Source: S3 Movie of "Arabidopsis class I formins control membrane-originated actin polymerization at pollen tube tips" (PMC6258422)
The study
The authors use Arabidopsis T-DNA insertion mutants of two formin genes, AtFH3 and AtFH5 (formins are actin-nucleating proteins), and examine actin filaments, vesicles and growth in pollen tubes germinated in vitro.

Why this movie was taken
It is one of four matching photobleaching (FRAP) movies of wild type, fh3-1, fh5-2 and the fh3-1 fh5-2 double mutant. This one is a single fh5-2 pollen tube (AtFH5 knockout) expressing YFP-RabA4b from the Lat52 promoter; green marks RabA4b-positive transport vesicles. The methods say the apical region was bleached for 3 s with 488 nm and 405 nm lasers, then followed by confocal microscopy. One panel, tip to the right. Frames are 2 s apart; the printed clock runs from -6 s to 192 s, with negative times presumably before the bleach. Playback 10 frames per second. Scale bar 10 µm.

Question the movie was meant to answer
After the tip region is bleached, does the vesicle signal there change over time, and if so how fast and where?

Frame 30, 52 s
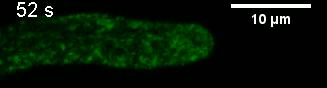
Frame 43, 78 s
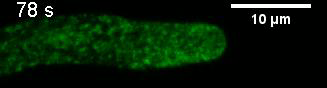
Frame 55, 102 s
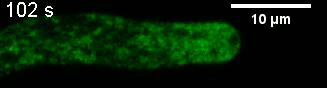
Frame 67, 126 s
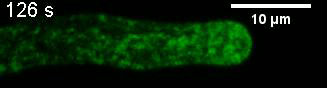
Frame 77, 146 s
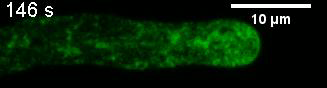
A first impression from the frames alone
A dark spot runs forward to the apex, stalls, and is left behind by the growing tip. Seen: the roughly 1 µm spot is about 1.3 µm behind the apical edge at 90 s and about 0.8 µm behind at 94 s, so it moves forward faster than the tip. From 100 to 112 s its centre hardly moves along the tube while the tip advances, and the gap grows to more than 1.5 µm as the spot blurs (eye estimates). At 90 s it is irregular, with a smaller dark lobe beside it. Inference: a shortage caused by fusion at the membrane should stay with the membrane. Approach, stall and blurring fit better a body that excludes vesicles, such as a small vacuole or ER mass, or a parcel of vesicle-poor cytoplasm carried into the apex. This reopens the organelle explanation that the notes weakened. Organelles of this size are normally kept out of the pollen tube apex, so an intruder in a formin mutant would be notable.

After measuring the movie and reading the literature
Dark bodies enter formin-mutant pollen tube tips
In one pollen tube lacking a formin (a protein that starts actin filaments), a dark patch about 1 µm wide and poor in vesicle marker advanced almost to the growing tip, dropped back and faded; similar patches appear in the one tube filmed of each other mutant, most in the double mutant, and none in the one wild-type tube.

What cannot be tested here comes first: there is no organelle marker or transmitted light, and there is one tube per genotype. Neither the identity of the spot nor an effect of genotype is shown.

The pollen tube apex is normally packed with small secretory vesicles, while larger organelles turn back in the subapex, held out by actin grown from the apical membrane (PMC7744591). AtFH3 and AtFH5 help build that actin.

The spot in the fh5-2 tube is real. It forms one track of 12 frames, 86-108 s, about 0.75-1.3 µm wide, its centre 0.32-0.50 as bright as the dome; scrambled texture gave at most 2 frames. The first reader's timing needs correction. The spot lay about 1.4-1.5 µm behind the edge until 92 s, went forward about 1.6 µm by 104 s at roughly twice the tip's speed, and came within 0.75 µm of the edge. Between 104 and 106 s it fell back about 0.6 µm. It then stayed nearly still and filled in as the tip grew away. Its origin was not seen.

Such motion argues against a shortage made by fusion at the membrane. The facing rim did dim, but blur contributes, and tip speed did not change.

Linked holes of at least 5 frames number 0 in wild type, 0 in fh3-1, 1 in fh5-2 and 4 in the double mutant; a looser threshold gives 0, 1, 1 and 3. An independent contrast test marks 0, 14, 12 and 37 of 78 frames. It recovers inserted holes in 64-78 of 78 wild-type frames, so the wild-type absence is a working negative for that tube. My earlier ranking of fh3-1 below fh5-2 failed this check. The threshold detector alone is too weak in wild type, and some double-mutant counts are coarse texture: scrambling gives 18 frames against 39 real. A hole before bleaching in the double mutant shows the class does not need bleaching.

The preferred reading, about 50%, is a vesicle-excluding body entering a poorly guarded apex. Vesicle-poor cytoplasm carried by streaming is nearly as likely, about 38%: the spot is no darker than empty shank patches, its outline varies, and it fills in.

The source paper averages apical signal, and Fig 3D contains the 90 s panel without comment. Organelle exclusion by apical actin is in print, so this is at most a new case of a known kind. Organelle markers imaged with RabA4b, scored blind in many tubes, would decide.

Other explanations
1. Parcel of vesicle-poor cytoplasm carried in by streaming, about 38%. For: same darkness as shank gaps, changing shape, filling-in at 106-116 s. Against: stays about 1 µm wide and dark for 22 s amid moving vesicles. Not excluded; it needs an organelle marker.
2. Shortage left by fusion at the membrane, about 5%. For: facing rim dims, and from 94 to 104 s the spot stays within about 1.4 µm of the membrane. Against: it starts 1.4 µm inside and finally separates by over 2 µm; double-mutant holes lie 2-3 µm deep.
3. Returning bleached but present membranes, about 4%. For: three of four movies show holes mainly after bleaching, and pre-bleach there are only 3 frames per movie. Against: a pre-bleach hole in the double mutant; signal around the spot already recovered.
4. Noise, compression or focus, about 3%. Against: 12-frame track against a chance maximum of 2. Movement in z may explain the fade and the step at 104-106 s.
Separate from these: the difference between movies may be tube-to-tube variation, smoother wild-type texture (pixel CV 0.13 against 0.16-0.185), or genotype. Sharpening wild-type contrast 1.3-1.45 fold still gave 0 holes, but n = 1 tube each.

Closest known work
Nearest opened: PMC7744591, a review by the same laboratory. It states, citing Qu et al. 2017 (not opened), that the apical actin structure is a barrier to invasion of large organelles, and describes ARA7 endosomes as absent from the wild-type tip. Same: predicts intruders if apical actin is weak. Left as new: an actual vesicle-poor patch tracked to within 0.75 µm of the apical edge and back in one fh5-2 tube, and similar patches in one tube each of fh3-1 and the double mutant.
PMC6321563 (opened): larger organelles usually stop and reverse near the subapical fringe; no mutant intruder in the passages read.
PMC10346980 (opened): lipid droplets move 0.22 µm/s, 0.13 with the formin inhibitor SMIFH2; the spot's 0.13 µm/s is of that order, which does not identify it.
PMC4892729 (opened): fim5 apical actin disorder; no organelle entry in passages read.
PMC6258422: the source (opened). Ten searches at most (36 used) found no report of dark bodies in formin-mutant apices; subscription papers were out of reach.

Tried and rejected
First minimum finder was captured by the lower cell edge and discarded. Tracking before frame 47 jumps: no origin claimed. My first cross-movie ranking, fh3-1 well below fh5-2 (1, 4, 13, 30 of 83 frames for wild type, fh3-1, fh5-2, double), did not survive: at loose thresholds fh3-1 matches or exceeds fh5-2 and ring contrast gives 14 against 12 frames. The threshold detector is also weak in wild type: a 12-frame inserted hole was found in 6 of 12 frames at depth 0.65 and 1 of 12 at 0.5, although another insertion test gave 22 of 26; the wild-type negative therefore rests on a check. In a check small text-mask pixels touch a few late fh5-2 frames (e.g. 96), so that one count may be one too high. An earlier local-contrast test showed only 2 fh5-2 frames and 3 fh3-1 frames above 0.35, against 32 in the double. Stricter segmentation lost visible double-mutant holes at frames 73-80. Growth speed for frames 5-25 is unreliable (bleached edge below threshold). No growth change with the spot.

